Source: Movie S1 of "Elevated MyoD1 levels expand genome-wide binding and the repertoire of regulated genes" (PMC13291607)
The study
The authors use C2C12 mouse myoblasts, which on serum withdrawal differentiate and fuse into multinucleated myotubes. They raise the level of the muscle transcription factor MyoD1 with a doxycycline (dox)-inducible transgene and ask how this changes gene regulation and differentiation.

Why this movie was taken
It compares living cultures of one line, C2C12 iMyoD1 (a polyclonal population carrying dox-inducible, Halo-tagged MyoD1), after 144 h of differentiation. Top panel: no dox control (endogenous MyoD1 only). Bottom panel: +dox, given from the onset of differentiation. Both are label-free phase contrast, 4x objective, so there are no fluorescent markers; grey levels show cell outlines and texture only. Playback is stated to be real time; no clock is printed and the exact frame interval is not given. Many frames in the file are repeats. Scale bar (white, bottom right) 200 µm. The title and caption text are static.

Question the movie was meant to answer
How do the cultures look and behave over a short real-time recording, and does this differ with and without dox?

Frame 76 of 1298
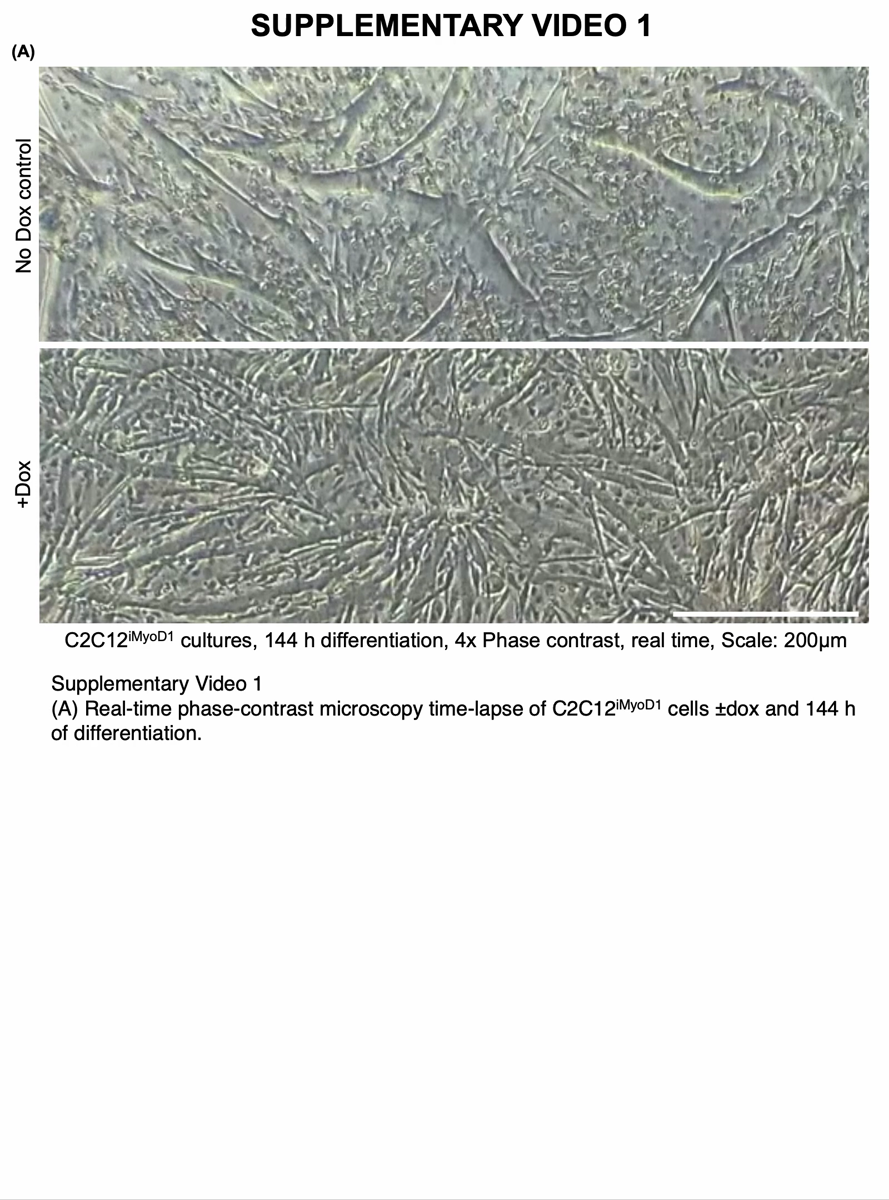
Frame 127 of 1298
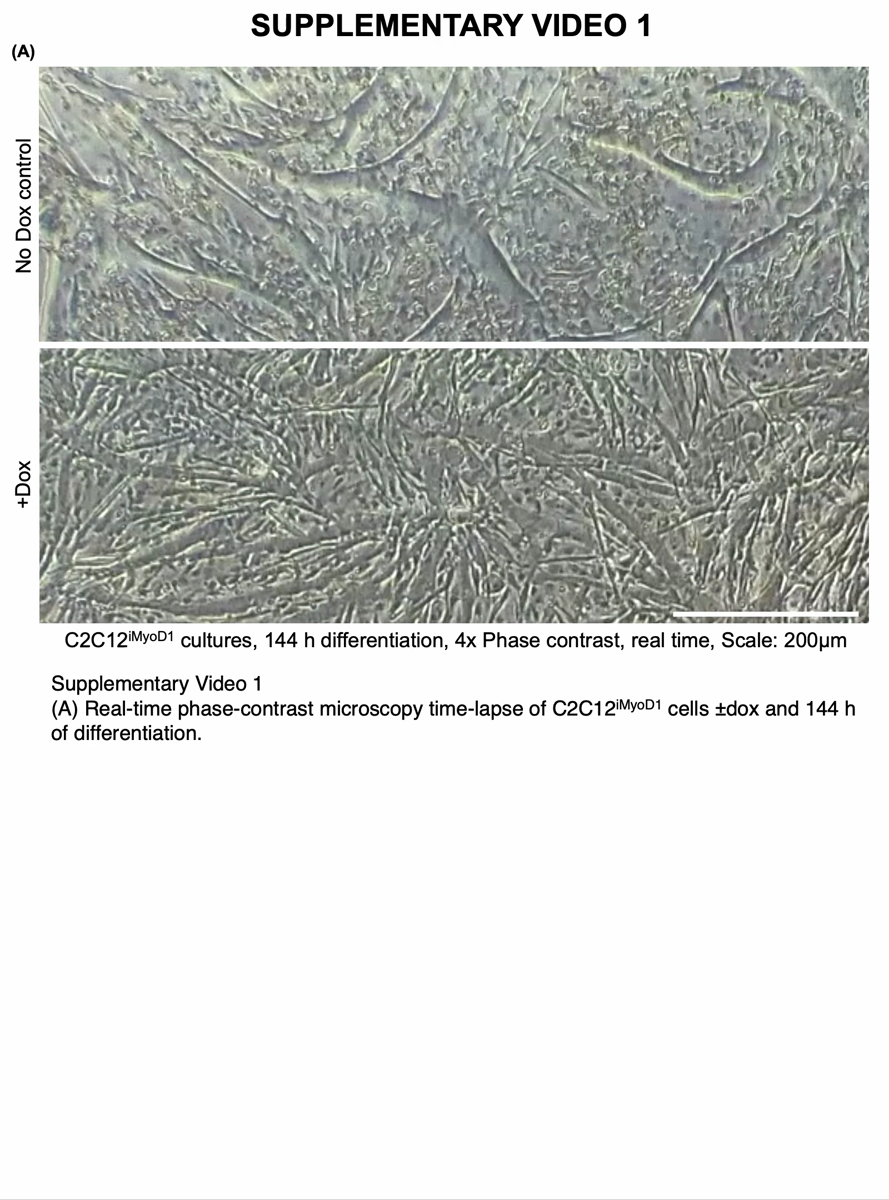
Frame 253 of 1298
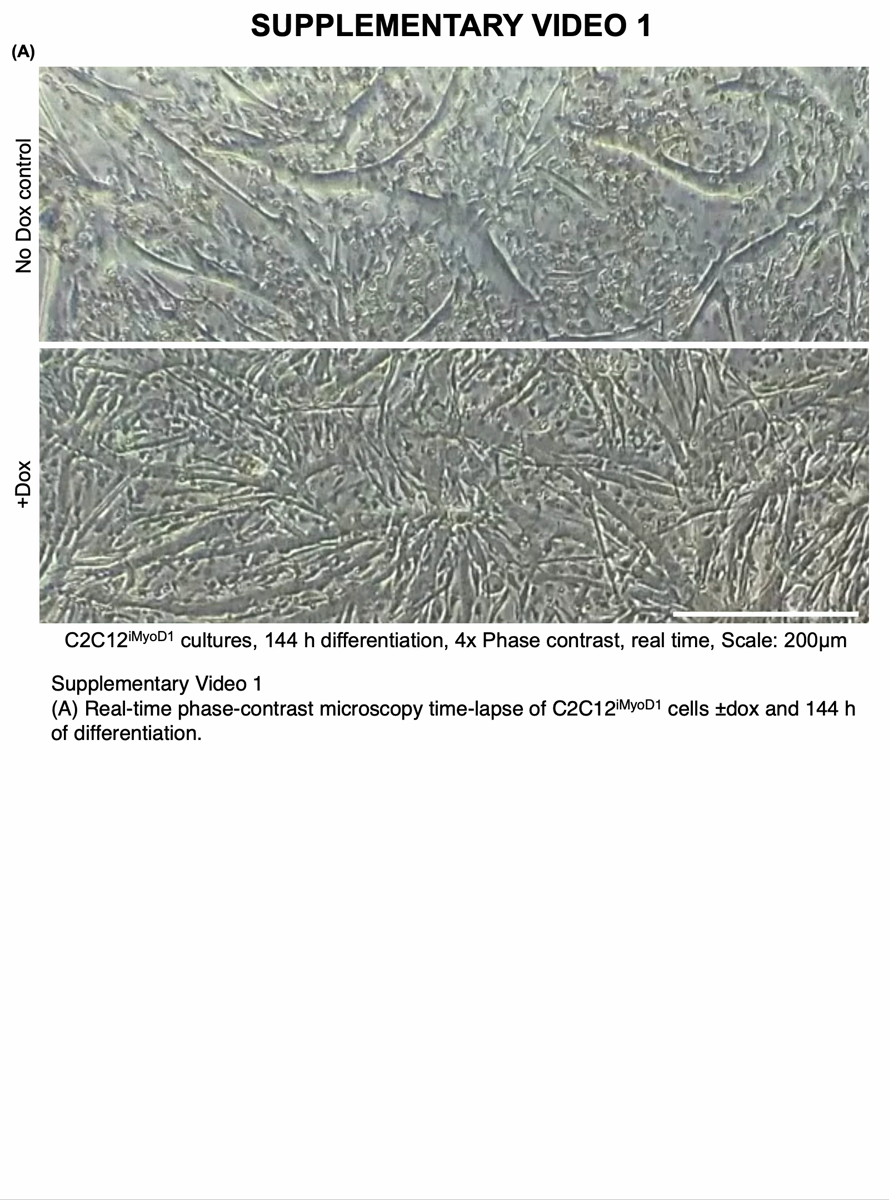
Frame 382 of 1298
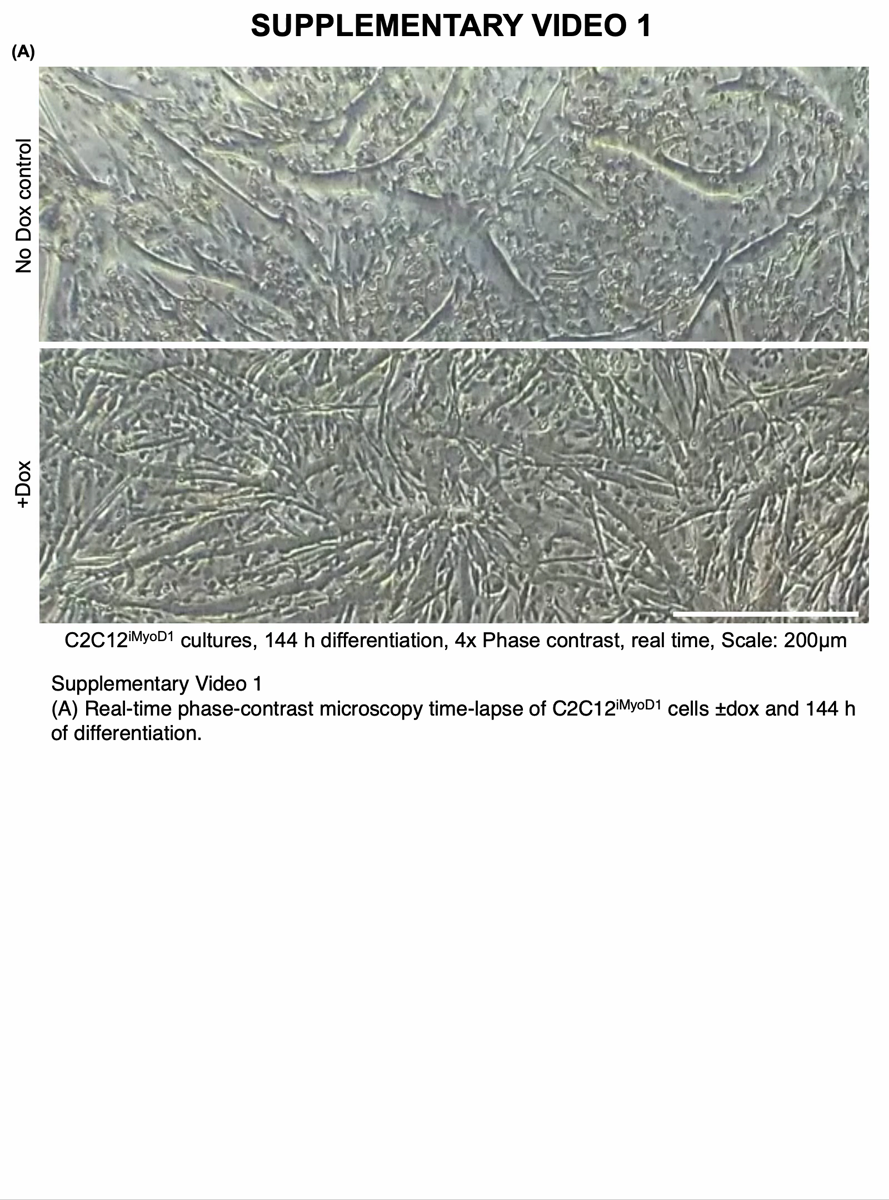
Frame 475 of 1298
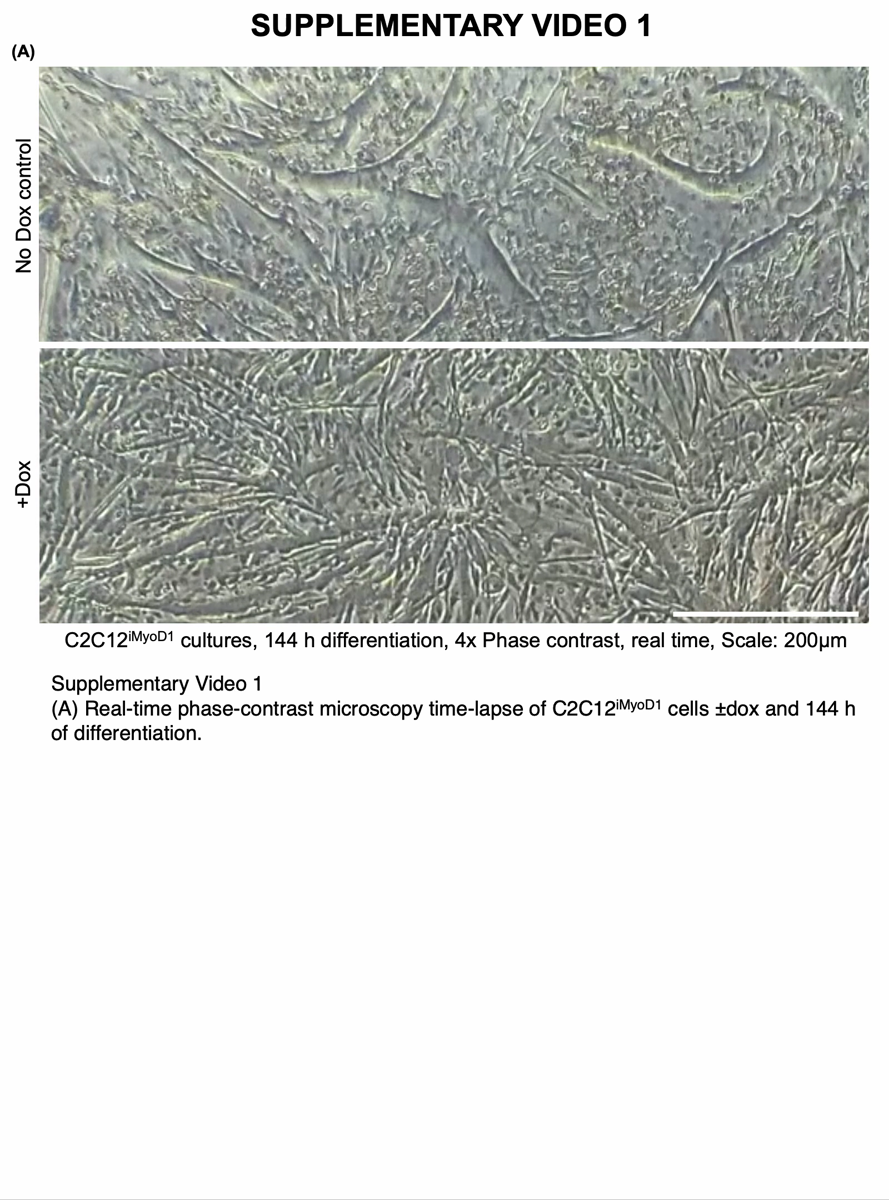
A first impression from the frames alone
The focus lies between the two beating groups yet moves last, so activation is not a simple wave crossing it. At frame 253 the far bundles are mostly displaced, the near-side cells are about halfway and the focus has barely moved. Later beats near 403, 442, 496 and 988 also show the focus lagging the far bundles. A plane wave from far to near should reach the focus before the near side. Inference: excitation may bypass the focus through another bundle or a branched syncytium, both groups may follow a source outside the field, or the focus may be a passive anchor that moves only when opposing pulls become unequal. The last would make its lag mechanical.

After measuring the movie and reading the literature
Star-shaped junction in beating muscle moves late
In one dish of spontaneously twitching mouse muscle cells, the star-shaped meeting point of several bundles starts to move slightly after cells on both sides of it in nearly every beat that can be judged, and tissue beside the star shortens late too, though what causes the delay is untested.

The cause of the delay described here is untested: phase contrast shows movement, not excitation, and the deciding tests (calcium or voltage imaging, cutting the flank) cannot be run on this file. Everything below concerns one junction in one culture.

With doxycycline this C2C12 sheet twitches as a connected network; the no-dox panel only drifts. At frame 253 the right-edge bundles have made 0.82 of their travel and the upper-left group 0.40, while the star-shaped junction between them has not moved; it has by 259. My first set of ten beats was picked partly for a still star, so I recounted with beats sorted only by the other two groups. On the rise the star trails the upper-left group in 20 of 21 beats; past the peak it stays displaced longer in 14 of 15. Whole-movie lags agree in both halves: about -0.4 file frame at the right edge, 0 at the upper left, +0.5 at the star. The star is not the only late place: an upper-left corner has the same lag, and the star trails it in only 14 of 21 rises.

A plane or single radial source explains about a third of the lag map, so a simple constant-speed wave is a poor full account of the motion. Local strain helps to separate shortening from being carried. The star's left flank is unshortened in 10 of 11 rise exposures and shortens at the next one in 9 of 11, when early patches have already done 0.73-0.80 of theirs. The flank signal is noisy, and the rest of the left bundle also shortens late in several beats.

The passive-anchor idea is weakened but not removed. In 6 of 10 beats the star moved far while the right side was still contracted; in 4 of 10 the right side had already relaxed, and tissue right of the star is slightly stretched early in all 11. Late excitation of the flank and a mechanical delay remain open.

Movie S2 shows no such late junction in its five dox panels, a weak test. The paper reports the contractions and their rates (Figs. 1G-H, 4F-G, S8C) but sums motion over all pixels. Electrode arrays under muscle cultures already show ordered, uneven spread of synchronised activity and suggest electrical coupling. What is left as new is small: one mechanically late junction with late shortening beside it.

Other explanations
1. Same excitation, mechanical delay (slack, series elasticity, slower fibres), about 25%. For: motion only, short lag, F also relaxes late (14 of 15). Nothing decisive against.
2. Passive anchor that moves when opposing pulls become unequal, about 15%. For: tissue right of F is already slightly stretched on 11 of 11 rise exposures (0.05-0.21 of maximum, 0.96 at 34); adding a negative right-side term to L raises R2 for F from 0.77 to 0.87; in 4 of 10 beats (259, 448, 505, 991) the right side had already relaxed (R3 0.06-0.28) when F was seen displaced. Against: in 6 of 10 (409, 535, 727, 856, 925, 1147) F reached 0.69-0.95 with R3 still 0.85-0.98, so release of the right side is not required; the flank shows no early strain. A right pull may contribute.
3. Curved front, or one out-of-field source reaching both groups by different paths: not separable from the main claim. Earliest motion is at the right edge, so a source at or beyond it is plausible. A plane or single source of constant speed explains only R2 0.31-0.32.
4. Video artefact, under 5%: checks.

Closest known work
Nearest: PMC6190753 (opened, matched passages), cultured primary muscle cells on a high-density electrode array. Same: culture-wide synchronised activity with ordered delays (up to 12 or 21 ms in two spikes), about 0.2 m/s overall and 0.5-1.1 m/s within pieces of tissue, opposite directions in different spikes. Differs: electrical, not C2C12, no strain and no late star-shaped junction in the passages read. Left as new: a mechanical late junction with late flank shortening, in one C2C12 field.
PMC5095645 (opened, matched passages), rat myotubes on electrodes. Same: near-synchronous firing, 150-200 cm/s, electrical coupling or incomplete fusion proposed, branch points discussed as sites of mismatch. Differs: electrical only.
PMC10427763 (listing only): optogenetics plus particle image velocimetry for myotube contractility; its opening does not mention onset order.

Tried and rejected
Corrected from the first version: the 10/10 beat count is partly circular (beats picked for low F, late frames for F moved) and is replaced by F-independent counts; 'F completes its move while the right side is contracted' holds in 6 of 10, not generally; late shortening is not only beside the star. Rejected: plane or single constant-speed source as a full account; tracker insensitivity; small amplitude. Not decided: regression between anchor and shared-source models. A check failed on a typing error. Frame 1297 is the clip looping back. No speed is given: frame rate was not read and the scale bar was not checked.

